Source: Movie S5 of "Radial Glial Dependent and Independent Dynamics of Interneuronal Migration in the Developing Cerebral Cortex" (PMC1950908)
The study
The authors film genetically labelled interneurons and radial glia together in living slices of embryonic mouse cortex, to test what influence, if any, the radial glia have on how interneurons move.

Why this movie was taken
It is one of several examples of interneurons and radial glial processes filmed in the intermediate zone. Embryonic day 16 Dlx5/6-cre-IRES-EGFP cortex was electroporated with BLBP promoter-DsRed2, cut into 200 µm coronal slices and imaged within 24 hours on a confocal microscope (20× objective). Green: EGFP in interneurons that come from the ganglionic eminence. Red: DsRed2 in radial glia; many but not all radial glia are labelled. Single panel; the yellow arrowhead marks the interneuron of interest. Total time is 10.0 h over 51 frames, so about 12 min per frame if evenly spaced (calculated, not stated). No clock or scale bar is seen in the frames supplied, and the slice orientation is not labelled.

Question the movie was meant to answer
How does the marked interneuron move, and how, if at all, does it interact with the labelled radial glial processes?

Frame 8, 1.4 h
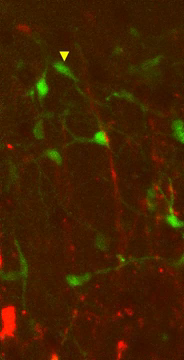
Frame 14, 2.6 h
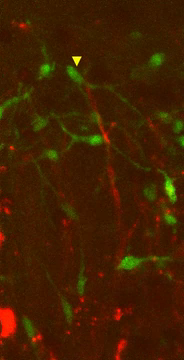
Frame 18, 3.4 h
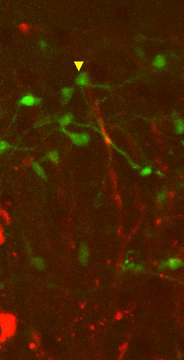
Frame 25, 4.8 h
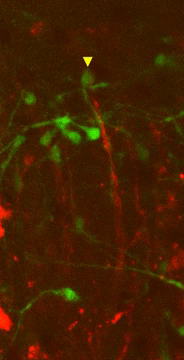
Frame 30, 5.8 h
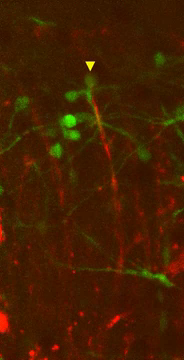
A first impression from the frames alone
Interneurons repeatedly cross the same fibre at two places, both near glial branch points. Seen: at the upper stretch one interneuron crosses at about 1.0-1.4 h, the bright one at 3.8-4.8 h, the marked cell leaves there at 6.6-6.8 h, and another bright cell hauls its soma on at 9.4-10.0 h. At the deeper stretch one cell passes at 2.4-3.4 h, another emerges at 3.4-4.4 h going the opposite way, and a third crosses by 9.0 h. The long stretch between has fewer clear soma crossings. The upper site carries a DsRed2-positive fork at 0-1 h, and the deeper site lies near the junction with an oblique strand. Inference: glial branch points could be adhesive or open gateways, or a non-glial corridor (axon bundle, vessel, matrix) could cross the fibre there. The notes treat crossings mostly one by one and never link them to glial branching.

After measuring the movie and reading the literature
Interneuron crossings cluster; fork link is unproven
In this one film, seven crossings of one glial fibre by migrating inhibitory neurons fall in two stretches, but many neighbouring lines without that fibre show similar busy stretches and the upper crossing point drifts away from the glial fork, so there is no good case that forks cause the clustering.

Interneurons in the embryonic cortex travel through a palisade of radial glial fibres. The first reader saw several cells cross one fibre at two places near glial branch points and suggested gateways there. The tests that would decide the cause, depth imaging, axon and vessel stains and many branched fibres, cannot be run on this material.

The crossings are real: 7 of 7 hand-listed events lie in two stretches, four upper and three deeper. Green occupies the fibre 24% of the time in the upper stretch, 14% in the lower and under 1% between. Red bleed-through adds about one grey level.

The clustering is not private to this fibre. Of 14 parallel lines, 12 are busier in the upper stretch than in the middle; only 8 of 14 show both busy stretches. The lines share cells, so this is weaker than the count suggests. Against my reading, the fibre has the highest lower occupancy of all 15 lines, and the lower band is faint when the fibre's surroundings are excluded. Banded traffic is thus better supported for the upper stretch.

Nor is the upper place fixed. Red landmarks move down 15-20 px in ten hours and the fork moves with them (by eye), while the point where green processes meet does not. Along the fibre it slides about 20 px, ending about 25 px from the fork. Lower events are steadier, 10-22 px below the oblique junction.

Fork proximity gives mixed results. The hand list is nearer to branch points than random positions (p = 0.010, or 0.040 with random branch sites), but post hoc and without allowing for bands. Automatic events are not unusually near: at three thresholds 3, 7 and 9 of 14 off-fibre lines are closer. Of five other movies none clearly repeats the pattern, and only S6 offers a clearly branched fibre.

One feature deserves a second look. In 4 of 5 time windows a leading meeting point of green processes lies within 2 px of the fibre, and late in the movie four or five processes converge there. Soma clusters off the fibre score as high, and depth is unknown.

The nearest paper opened is the source, which counts passing, pausing, turning and attaching at strands; in the parts read it does not map positions along a fibre. Figures 4-7 and S1 were not opened. Verdict, for one fibre in one movie: clustering seen; branch-point link not supported but not excluded; banded traffic most likely, its substrate inferred.

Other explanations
1. Glial branch points as adhesive sites or gateways (about 12%). For: hand-list p values; late splitting of the red fibre just below the convergence point; lower events keep within 10-22 px of the junction. Against: upper point slides from the fork; no automatic excess; 0 of 5 movies repeat it. Not excluded.

2. A meeting point on the fibre not tied to a fork (about 15%). For: in an unrestricted map a leading star point (top five) lies within 2 px of the fibre in 4 of 5 time windows; four arms by computation in 4 of 4 windows over frames 37-51, up to five processes by eye. Against: a check searched only within 6 px of the fibre, so its closeness to the fibre is partly built in; in a check the fibre point ranks first in only 1 of those 4 windows; in-band scores off the fibre are as high (3.9 at dx -40, 3.66 at dx 0), though those are soma clusters; depth unknown.

3. Projection or focus artefact as the whole explanation (about 8%). For: no depth data, many radial glia unlabelled. Against: several cells change course at the fibre.

4. Chance clustering of few, dependent events (about 5%): seven events, one fibre.

Drift is real and weakens 'same place'; bleed-through is negligible.

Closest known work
Nearest, opened: PMC1950908 (source). Same cells and movie; reports passing, pausing, turning and attaching at radial glial strands and two-way tangential traffic. What is left as new is only the position of crossings along one fibre and their drift relative to a fork.
PMC5167520 (opened by passages): deep (subplate/IZ) and marginal entry paths, trajectory shared with thalamocortical axons; fits banded traffic; no single-fibre crossing analysis in those passages.
PMC10538647 (opened by passages; review): cites gap-junction attachment to radial glia and attachment to vessels for radial migration; no branch-point sites found.
PMC3401901 (abstract in search only): two tangential streams, preplate and IZ.
PMC7229000 (abstract only): vessel-associated interneuron migration.
Seven searches found no paper on crossings at radial glial branch points; they cover only titles and abstracts of open papers.

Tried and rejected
A convergence map from local ridge orientation missed the visible star-shaped meeting point and was not validated; replaced by a ray-counting score that found 6 of 6 synthetic arms, 3-4 px off. Phase correlation for drift was replaced by regional template matching. Dark background holes were inconsistent as a drift reference: one near (y 67, x 97) stayed put, others jumped, so whether the whole tissue or mainly the red structures moved is unresolved. Ray-score peaks in other movies fell mostly on arrowheads, text, crop edges or soma clusters and were not used. Tracing in S7 and S4 hopped between fibres, so those kymographs are qualitative. The fibre trace is also uncertain by a few pixels early on, when the fibre is dim.

